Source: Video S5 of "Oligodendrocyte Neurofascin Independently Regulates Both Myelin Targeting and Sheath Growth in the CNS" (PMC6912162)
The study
The authors use living zebrafish larvae, alongside mice, to ask how individual oligodendrocytes choose what to myelinate and grow their sheaths, and what the adhesion molecule Neurofascin B does in this.

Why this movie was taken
It is part of a comparison of control-injected animals with animals injected with a morpholino against nfascb. If it is Video S5, this is a control-injected animal. Anaesthetised Tg(sox10:KalTA4, UAS:mEGFP) embryo, filmed from about 2.5 days post-fertilization. Single grey channel: membrane-tethered GFP outlines oligodendrocytes and their processes; no separate marker for neurons or axons is stated. Confocal z-stacks of the spinal cord, displayed as projections; lateral view, anterior left, dorsal up. One panel, 72 frames, 10 min apart; the printed clock (h:min) runs from 00:00 to 11:50. No scale bar is visible in the two frames supplied.

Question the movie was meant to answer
How do oligodendrocyte processes behave over time when they meet cell bodies?

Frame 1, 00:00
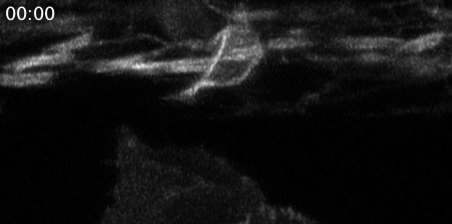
Oligodendrocytes in the larval zebrafish spinal cord extend processes that sample nearby surfaces, then convert selected axon contacts into sheaths that spiral around the axon and lengthen along it. Insulated axons conduct faster, so membrane placed on a neuronal cell body would be misdirected; in other work such wrapping occurs in most wild-type fish at 3 days and has mostly gone a day later [PMC6805957]. Neurofascin B is a cell-adhesion molecule, and the study asks whether it helps oligodendrocytes choose axons and extend sheaths along them. This movie, probably of a control animal, follows what a process does after meeting a cell body: hold on, wrap it or withdraw.

At about 2.5 days, ensheathment is already under way. Membrane-tethered GFP lines elongated, tube-like profiles running along the anterior-posterior axis, as expected of young sheaths on longitudinal axons. Among them, a cell-sized profile has a continuous rim, a hazy interior, a bright oblique strand along its anterior side and a process tapering from its anterior-ventral corner. This is most likely an oligodendrocyte's own soma: it gives rise to a process and a sheath crosses it, as for oligodendrocyte somata in the study's other movies. A neuron wrapped by membrane is not excluded without a neuronal marker. The broad, faint, ragged-edged cell further ventrally is probably another sox10-lineage cell, perhaps neural-crest-derived, outside the cord.

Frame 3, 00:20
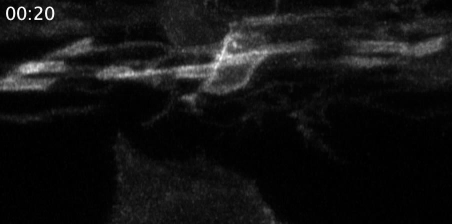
Over these 20 minutes the oligodendrocyte membrane behaves in two ways: free tips keep searching while membrane on axons and around the rounded profile holds. The extension at the anterior-ventral edge of that profile tapers forward at first, swings ventrally within 10 minutes, and by 00:20 is a short bright stub with a thin, faint process reaching anteriorly and ventrally nearby. Such rapid redirection fits actin-driven probing by a tip that has not found a stable partner; in other work, oligodendrocyte processes extend and retract on this timescale. Fine branches also become visible further posterior and ventral, though a small shift in depth could have revealed some of them.

The rounded profile keeps its rim and oblique strand, so there is no sign yet of withdrawal. Its link to a motile process does not settle its identity: a neuron's wrapping or an oligodendrocyte's own soma could look this way. The longitudinal sheaths largely persist, consistent with firmer attachment to axons.

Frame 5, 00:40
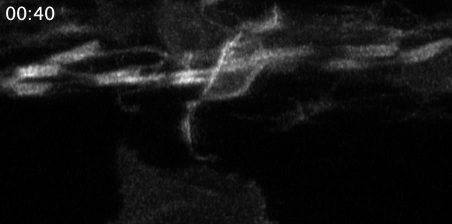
The oligodendrocyte-lineage cell puts out a fast ventral probe from the anterior-ventral corner of the rounded profile. The short stub becomes a thick, bright process within 10 minutes. By 00:40 it is thinner and longer, and its tip hooks posteriorly near the dorsal edge of the faint ventral cell. Thick-then-thin growth suggests membrane gathered in a broad leading process and then drawn out as the tip advanced, probably by actin-driven protrusion. The hook could mean the tip met a surface and turned, but the projection cannot prove contact.

At the dorsal end of the oblique strand, membrane runs dorsally and then posteriorly along a longitudinal line, with an upturned tip at 00:40. The strand forms the anterior edge of the profile and lines up with both extensions, so the profile is most simply the soma from which both arise. The rim persists without withdrawal. Other fine ventral branches rearrange or fade while most longitudinal sheaths hold, again separating exploratory tips from axon-attached membrane.

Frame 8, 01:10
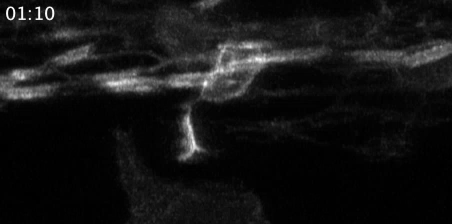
The oligodendrocyte-lineage cell stops lengthening its ventral process and reinforces it, while its tip keeps testing new directions. The posterior hook is gone within 10 minutes. The shaft brightens to about the same depth, then puts out a short anterior foot and, by 01:10, a posterior spur as well. More membrane has probably flowed into the shaft, or a thin sheet has turned edge-on. A splayed end suggests it met something it could not pass, but a clear gap separates it from the faint ventral cell, so that cell is unlikely to be the obstacle.

The dorsal extension loses its upturned tip and now lies close along the dorsal side of the rounded profile. The oblique strand, straight until 01:00, is now kinked, with a bright spot near the longitudinal sheath and a thin ventral part. This could be local attachment or lost tension. The rim persists, so the cell is remodelling its membrane here without releasing the profile, whose identity remains unsettled.

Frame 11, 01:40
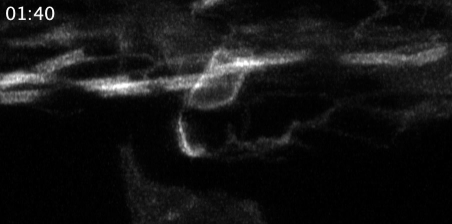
The oligodendrocyte-lineage cell commits its ventral process to one direction: the anterior foot is gone within 10 minutes, while the posterior spur persists and thickens, curving the shaft into a hook. A probe that keeps one branch and drops the other has probably found better adhesion on that side. The hook and the ventral rim of the rounded profile now partly border a dark, cell-sized space, with a very faint line on its posterior side from 01:30. An unlabelled cell body, perhaps a neuron, could lie there and guide the process around it, but GFP cannot show it.

From further posterior, fine crossing branches give way to a more prominent, jagged process whose forked end approaches the hook. It runs back toward a faint labelled cell at the posterior edge of the field, so a second lineage cell is probably probing the same region; contact is not resolved.

Dorsally, the longitudinal membrane segment returns at 01:20 at its former level beside the sheaths and dims again by 01:40, so the cell may be touching the same axon repeatedly. The oblique strand is straight again at 01:20 and its bright spot is intermittent, weakening my earlier idea of lasting attachment or lost tension. The rim still holds.

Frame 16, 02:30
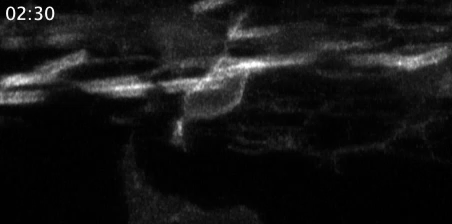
The oligodendrocyte-lineage cell now withdraws its ventral probe while membrane on the rounded profile spreads ventrally. The hook persists at 01:50 with a brief anterior side branch, fades at 02:00 and is gone by 02:10, leaving a straight shaft. That shaft holds its length until 02:20, then shortens to a diffuse stub within 10 minutes. This two-step loss suggests that the tip let go before the shaft collapsed, probably through actin disassembly or contraction. My earlier reading of the hook as a commitment was wrong: that contact did not last.

From 02:00 the rim becomes angular and extends ventrally toward the base of the process. Retracting membrane could be feeding this spread, or tension could be deforming the cell. Dorsally, the longitudinal segment brightens at 01:50, weakens, and brightens again at 02:30 in the same place, with an oblique shaft beside it at 02:20. This looks like renewed contact with one axon, as in other work where oligodendrocytes ensheath the same stretch repeatedly before a sheath stabilises [PMC10198724]; a depth flicker is also possible. Posterior ventral branches keep reorganizing, while the main longitudinal sheaths persist.

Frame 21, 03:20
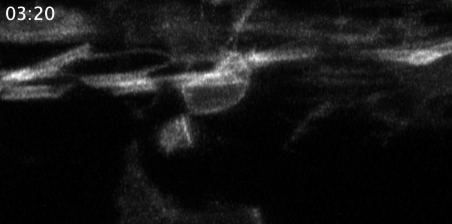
The oligodendrocyte-lineage cell rebuilds its ventral process and repeatedly flattens the end into a sheet, so the withdrawal in my last note was only a pause. The stub lengthens again by 02:40. By 02:50 it has a bright, curved edge with a faint web on its anterior side; the web shrinks at 03:00, is nearly lost at 03:10, and reopens as a broad patch by 03:20. This is probably a lamella, actin-driven and spreading over a surface, with the bright line a fold or edge-on membrane. An unlabelled cell body could be that surface, but stable wrapping has not occurred.

The rounded profile loses its angular ventral corner after 02:40, favouring transient pull by the process over lasting spread of membrane. By 03:20 it is flatter along its dorsal side, with a small rounded outline at its posterior-dorsal corner, perhaps a membrane fold. The dorsal longitudinal segment stays clear from 02:30 to 03:10 and dims at 03:20, its longest continuous contact so far. From the ventral side, the broad faint cell raises a curved spike that almost reaches the sheaths at 02:50 and then shortens. Posterior ventral processes reorganize while the main sheaths persist.

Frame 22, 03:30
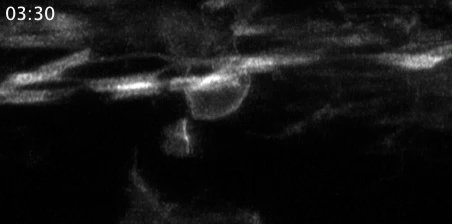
The oligodendrocyte-lineage cell keeps its ventral process but thins the sheet beside it. Over these 10 minutes the anterior web dims markedly while covering nearly the same area, and the bright line along its posterior side persists, slightly longer and with a small kink. The web's outline holds as its signal falls, so membrane has probably spread thinner or been partly drawn back, rather than the whole lamella collapsing. The persistent line suggests a more stable fold or core, from which the sheet can be renewed. There is still no closed outline to indicate wrapping of an unlabelled cell body.

The rounded profile regains a fuller curve as its flat dorsal line gives way to a bright oblique band, so that flattening was temporary. Dorsally, the oblique shaft gives way to a thin strand, and the longitudinal segment brightens again at its former level, so the dip at 03:20 was brief and the cell still favours that axon. The main sheaths persist.

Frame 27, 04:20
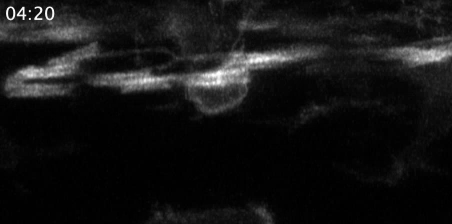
The oligodendrocyte-lineage cell abandons its ventral exploration. By 03:40 the web and its bright line have collapsed to a faint oblique process, and by 03:50 only a small stub remains at the anterior-ventral rim of the rounded profile. The stub lingers, then is barely visible at 04:20. This fast-then-slow shortening fits loss of adhesion followed by actin-dependent retraction; a focus change is unlikely because nearby sheaths stay clear. My suggestion that the bright line was a stable core was wrong. In a neighbouring movie of this study a similar sheet closes into a rimmed sphere within about an hour and persists; here the sheet is lost before closing. The broad faint cell further ventrally pulls in its dorsal spike between 03:30 and 03:50 as well, so both cells retreat together, perhaps by chance.

The profile keeps its rim, indented anteriorly from 03:50, perhaps where retracting membrane pulled on it or was reabsorbed. Across its dorsal part, the oblique band broadens along the axon tract and resolves into roughly parallel lines by 04:20, suggesting a sheath passing over the profile. Thin dorsal strands and the longitudinal segment they lead to persist, while posterior ventral branches keep rearranging. Membrane aligned with axons again outlasts the ventral probe.

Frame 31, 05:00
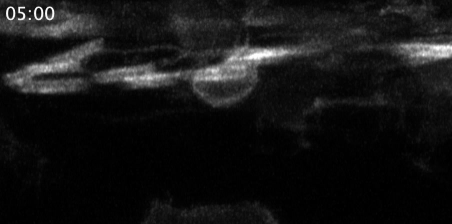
With no ventral process left, the membrane around the rounded profile relaxes into a smooth curve. The anterior-ventral notch is still sharp at 04:30 but gone by 04:40. The lower rim is briefly ragged at 04:50 and smooth again at 05:00, with no new probe sent out. This recovery fits local deformation by the retracting process, and its stub was probably reabsorbed there. Five hours of an unbroken rim around a hazy interior is what an oligodendrocyte's own soma would show; a stably wrapped neuron is less likely.

The parallel lines across the dorsal part persist, strengthening the sheath reading. By 05:00 the rim curves clearly beyond their posterior end, so cell body and sheath look like overlapping but distinct structures. The thin dorsal strands persist at their bases while their upper parts vary.

Posterior and ventral, an exploratory process straightens along the anterior-posterior axis while its anterior end keeps forking ventrally. From 04:50 to 05:00 a faint, cell-sized patch emerges just anterior to that end, close to the rounded profile. The process may be touching a weakly labelled cell there or may belong to it, rather than following an axon towards a sheath.

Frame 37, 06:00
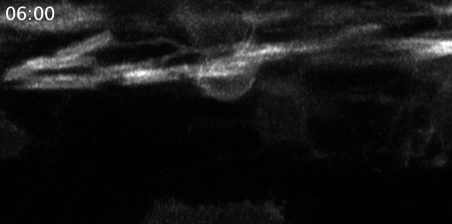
Oligodendrocyte sheaths keep extending along axons while exploratory membrane below them turns over. Toward the anterior, the oblique sheath's posterior end creeps backward by about 05:40, then holds. After 05:30 the branch beneath it lengthens posteriorly, and the gap between the lower sheath and its neighbour nearly closes by 06:00. Posterior to the rounded profile, a thin oblique arm joins the tract and is continuous with it by 06:00. Slow, directed growth fits lateral sheath extension along axons; tissue drift explains only part of the oblique sheath's advance.

The posterior ventral process fades after 05:10 without thickening into a sheath, so my earlier suggestion of a link to the faint cell is untested. The faint cell itself remains just ventral and posterior to the rounded profile, changing from rounded at 05:40 to angular by 05:50. It could be thin membrane spread over a cell body, or another weakly labelled cell; further posterior, fine branches keep rearranging.

The rounded profile folds inward again at its anterior-ventral edge at 05:20, with no ventral process attached, and smooths by 05:40. The membrane there can therefore buckle without being pulled by a retracting probe. The profile then narrows slightly and its interior becomes hazier, perhaps because more of its surface is viewed face-on. Its paired dorsal strands shorten and re-extend.

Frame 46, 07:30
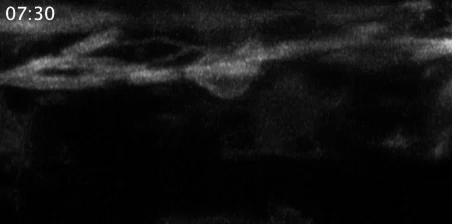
The anterior oligodendrocyte sheaths keep filling out along their axons. The branch beneath the oblique sheath and the lower sheath broaden until, from about 07:00, their posterior ends can no longer be separated from the next sheath; the lens-shaped space they enclose stays open. Slow sheath growth, with membrane added as it wraps and lengthens, would explain this. It need not mean fusion: sheaths on neighbouring axons can overlap in projection, and the 07:30 image is softer, which exaggerates the merging. The oblique arm posterior to the rounded profile also persists.

The faint ventral patch persists and now looks like a cell: its sides sharpen by 07:00, and it forms a dome at 07:20. Fine processes appear along its ventral edge and at its corners, then change within tens of minutes. A second cell of similar brightness is clear at the anterior edge of the field by 06:20, and both brighten slowly, so they may be lineage cells building up the reporter or coming into view. Long, wavy processes run beneath the sheaths between the two around 06:40 and 07:20 without becoming sheaths.

The rounded profile keeps its rim, while its dorsal strands shorten to a small loop, indistinct by 07:30; the dorsal longitudinal segment dims as well.

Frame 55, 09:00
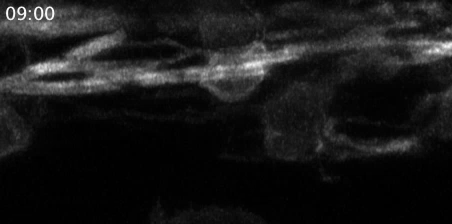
Oligodendrocyte-lineage processes now explore the faint ventral cell while established sheaths hold. Bright membrane at that cell's ventral edge (07:40) and anterior-ventral corner (08:00) is gone by 08:20, so those contacts, if real, were brief. Posterior to it, a bright patch of process appears at 07:40 in the gap toward the posterior labelled cell. By 08:30 it is a curved process, by 08:40 it reaches the faint cell's posterior-ventral side, and by 09:00 it is thick. Its end splits there, one short arm running dorsally along the cell's flank and thin twigs running ventrally. It has probably met the surface and is testing it. It could instead arise from this cell, and nothing yet shows lasting wrapping.

The faint, cell-sized patch dorsal to the rounded profile, visible since the start, now shows a sharper anterior edge, with the profile's thin dorsal strands near its posterior side. It may be another weakly labelled cell or thin membrane over a soma; its steady signal gives no sign of arrival or wrapping.

The rounded profile keeps its rim, and long, thin processes beneath the sheaths come and go. The lens-shaped space between the anterior sheaths remains open.

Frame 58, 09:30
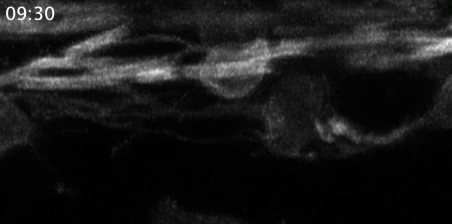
The oligodendrocyte-lineage process at the faint ventral cell spreads onto it, then pulls back. By 09:10 its ventral twigs are gone and its end has opened into a lacy fan. At 09:20 the fan lies dimmer and further anterior over the cell's posterior half; by 09:30 it has drawn back to a bright, folded knot at the posterior flank. Actin-driven spreading followed by loss of adhesion would explain this, with membrane bunching as it retracts. If this is a neuron's cell body, it was sampled and not wrapped, although overlap in projection cannot be excluded. The curved shaft now runs posteriorly into another labelled cell, making an origin from the faint cell less likely.

From 09:20 a thin, irregular mesh spreads beneath the anterior sheaths, fanning posteriorly from the labelled cell at the anterior edge of the field. By 09:30 a wavy strand reaches the faint cell's anterior side, where the edge brightens; this could be a second contact, so neighbouring lineage cells may be meeting here from both sides. The main sheaths and the rounded profile's rim hold, again outlasting exploratory membrane.

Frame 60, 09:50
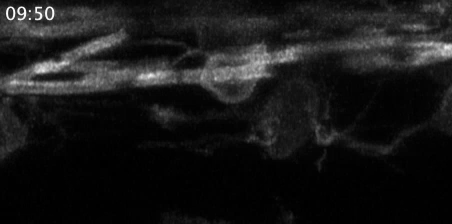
The posterior oligodendrocyte-lineage process keeps its apparent hold on the faint ventral cell but changes from a bulky end to fine probes, so the pull-back in my last note was not a release. By 09:40 the folded knot has opened into a thin arm running dorsally along the cell's posterior flank. By 09:50 that arm is fainter, a small cup remains at the flank, and a ventral twig and a fine dorsal-posterior branch extend nearby. The shaft thins and kinks meanwhile, so membrane has probably been redistributed or drawn back while a small adhesive site persists.

On the anterior side, the edge brightening resolves by 09:50 into a small, branched foot joined to a long, thin process, which strengthens the second-contact reading. The cell looks narrower and more oval between these contacts, but no bright rim links them, so this looks like sampling from two sides, not wrapping.

The mesh beneath the anterior sheaths largely fades, while the sheaths and the rounded profile's rim persist.

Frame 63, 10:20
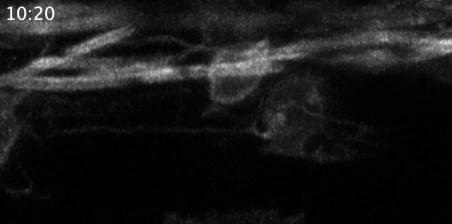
The faint ventral cell loses its apparent link to the posterior cell, yet membrane at its flank stays and respreads. By 10:00 the curved shaft has nearly vanished between a bright stub on the posterior cell and a star-shaped node on the flank. That node condenses to a compact spot by 10:10, then gives way by 10:20 to a lacy sheet reaching posteriorly and ventrally, with fine strands across the cell. Tension may have broken the contact, after which actin gathered and re-spread the membrane. Because this membrane survives without the shaft, it may belong to the faint cell, so I was too quick to call that origin less likely. The posterior cell itself is gone by 10:10 while the sheaths stay sharp, so it has moved beyond the edge of the field or out of the imaged depth. Oligodendrocyte precursors space themselves by contact-mediated repulsion in other work [PMC8766310]; contact, parting and departure would fit that, if both are lineage cells.

On the anterior side, the thin process becomes long and nearly straight by 10:10 and keeps its small foot, suggesting tension or guidance along an axon. It reaches back almost to the anterior labelled cell, so its owner is unclear. The bright interior specks do not establish wrapping. The rounded profile grows angular anteriorly, with a faint ventral spur at 10:20, while the main sheaths hold.

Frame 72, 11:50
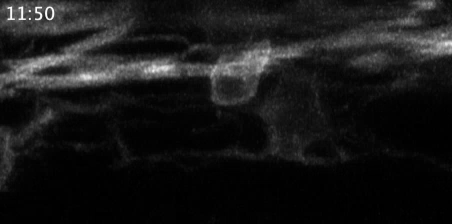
The faint ventral cell now behaves like a process-bearing oligodendrocyte-lineage cell, correcting my reading of a neuron sampled from two sides. Its long anterior process breaks by 10:40, leaving a forked stub still attached to it, and fine spikes radiate from its ventral edge at 11:00. A posterior foot is sent out and drawn in repeatedly, is long at 11:40, then thins as a long anterior process becomes continuous with its ventral border at 11:50. Actin-driven probing, with membrane redistributed between arms, probably explains this turnover. At the anterior edge of the field another labelled cell becomes drawn out and sends branches back beneath the sheaths, so the region between the two cells is explored from both ends.

The anterior sheaths hold without clear further growth: their thick ends retreat and return by about as much as the tissue drifts.

The rounded profile loses its ventral spur by 10:40 and ends as a clear ring whose interior is about half as bright as its rim but well above the dark surroundings. Persistence for nearly 12 hours, with processes arising from it, favours an oligodendrocyte's own soma, but a stably wrapped neuron is not excluded. Overall, exploratory contacts are brief and axon-aligned membrane lasts; without a neuronal marker, rejection of neuronal somata remains unproven here.

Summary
Oligodendrocytes search with motile, probably actin-driven processes and keep the membrane that settles along axons as sheaths, which speed conduction. Longitudinal sheaths were already present at 00:00, crossing a rounded, rimmed profile that is most likely an oligodendrocyte's own soma. A process from its anterior-ventral corner grew ventrally by 00:40, hooked around a dark, cell-sized space by 01:40 and shortened by 02:30. It regrew with a web-like sheet (02:50–03:30), then collapsed by 03:50. Dorsally, the same profile repeatedly touched one longitudinal line, brightest at intervals from 00:10 and steadier from 03:30 to about 07:20.

Sheaths mostly held, and the anterior ones slowly extended between about 04:30 and 09:00. A faint ventral cell came into view at 04:50–05:00 and brightened roughly threefold by 10:40; another became clear at the anterior edge by 06:20. Membrane at the faint cell's posterior flank fanned out, knotted and respread (09:00–10:20) as its link to a posterior labelled cell broke and that cell left view. By 11:50 long processes ran from its ventral border, suggesting that it belongs to the oligodendrocyte lineage. Exploratory membrane therefore turned over within tens of minutes, while axon-aligned membrane generally lasted for hours.

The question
The movie answers it only partly. The clearest candidate is the ventral process: it curved around a possible unlabelled cell body at 01:40, made a temporary sheet at 02:50–03:30 and was gone by 04:20 without enclosing anything. In the neighbouring movie a similar sheet closed into a rimmed sphere on a stalk within about an hour and stayed for hours, so here the attempt stopped before closure. This fits brief sampling followed by withdrawal, and wild-type oligodendrocytes are known to retract membrane from neuronal somata [PMC6805957, PMC5912901], but no neuron is labelled here. The rounded profile persists from 00:00 to 11:50 and is not good evidence of stable neuronal wrapping. Contacts at the faint cell (09:00–10:20) may be that cell's own processes or meetings between lineage cells. One animal of uncertain treatment cannot show what Neurofascin B does.

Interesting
1. The ventral process returned to the same region after a near-complete withdrawal (02:30–03:20), forming sheets instead of a hook, and the dorsal contact also flickered at one fixed place. Oligodendrocytes repeatedly ensheath the same stretch of axon before a sheath stabilises [PMC10198724]; cell bodies may be tested the same way. Confidence is moderate for the behaviour and low for the cue. Label neurons and membrane-bound actin together, and test whether return sites match neuronal somata.

2. The profile's anterior-ventral rim notched as its process retracted (03:50–04:30), recovered by 04:40, then folded again at 05:20 with no process attached. Pull by a process is therefore not needed for every notch; the cortex may buckle as the cell reshapes. Confidence is moderate for the second fold. Cut a process by laser and measure rim recoil, with and without myosin inhibition.

3. The faint cells appeared late and brightened for hours while the sheaths did not. They may be precursors newly expressing the reporter, or cells moving into the imaged depth. One parted from a labelled neighbour after contact, which could be repulsion between precursors. Confidence is low. Image deeper stacks with olig2 and mbp reporters and a nuclear marker, and follow whether they make sheaths.

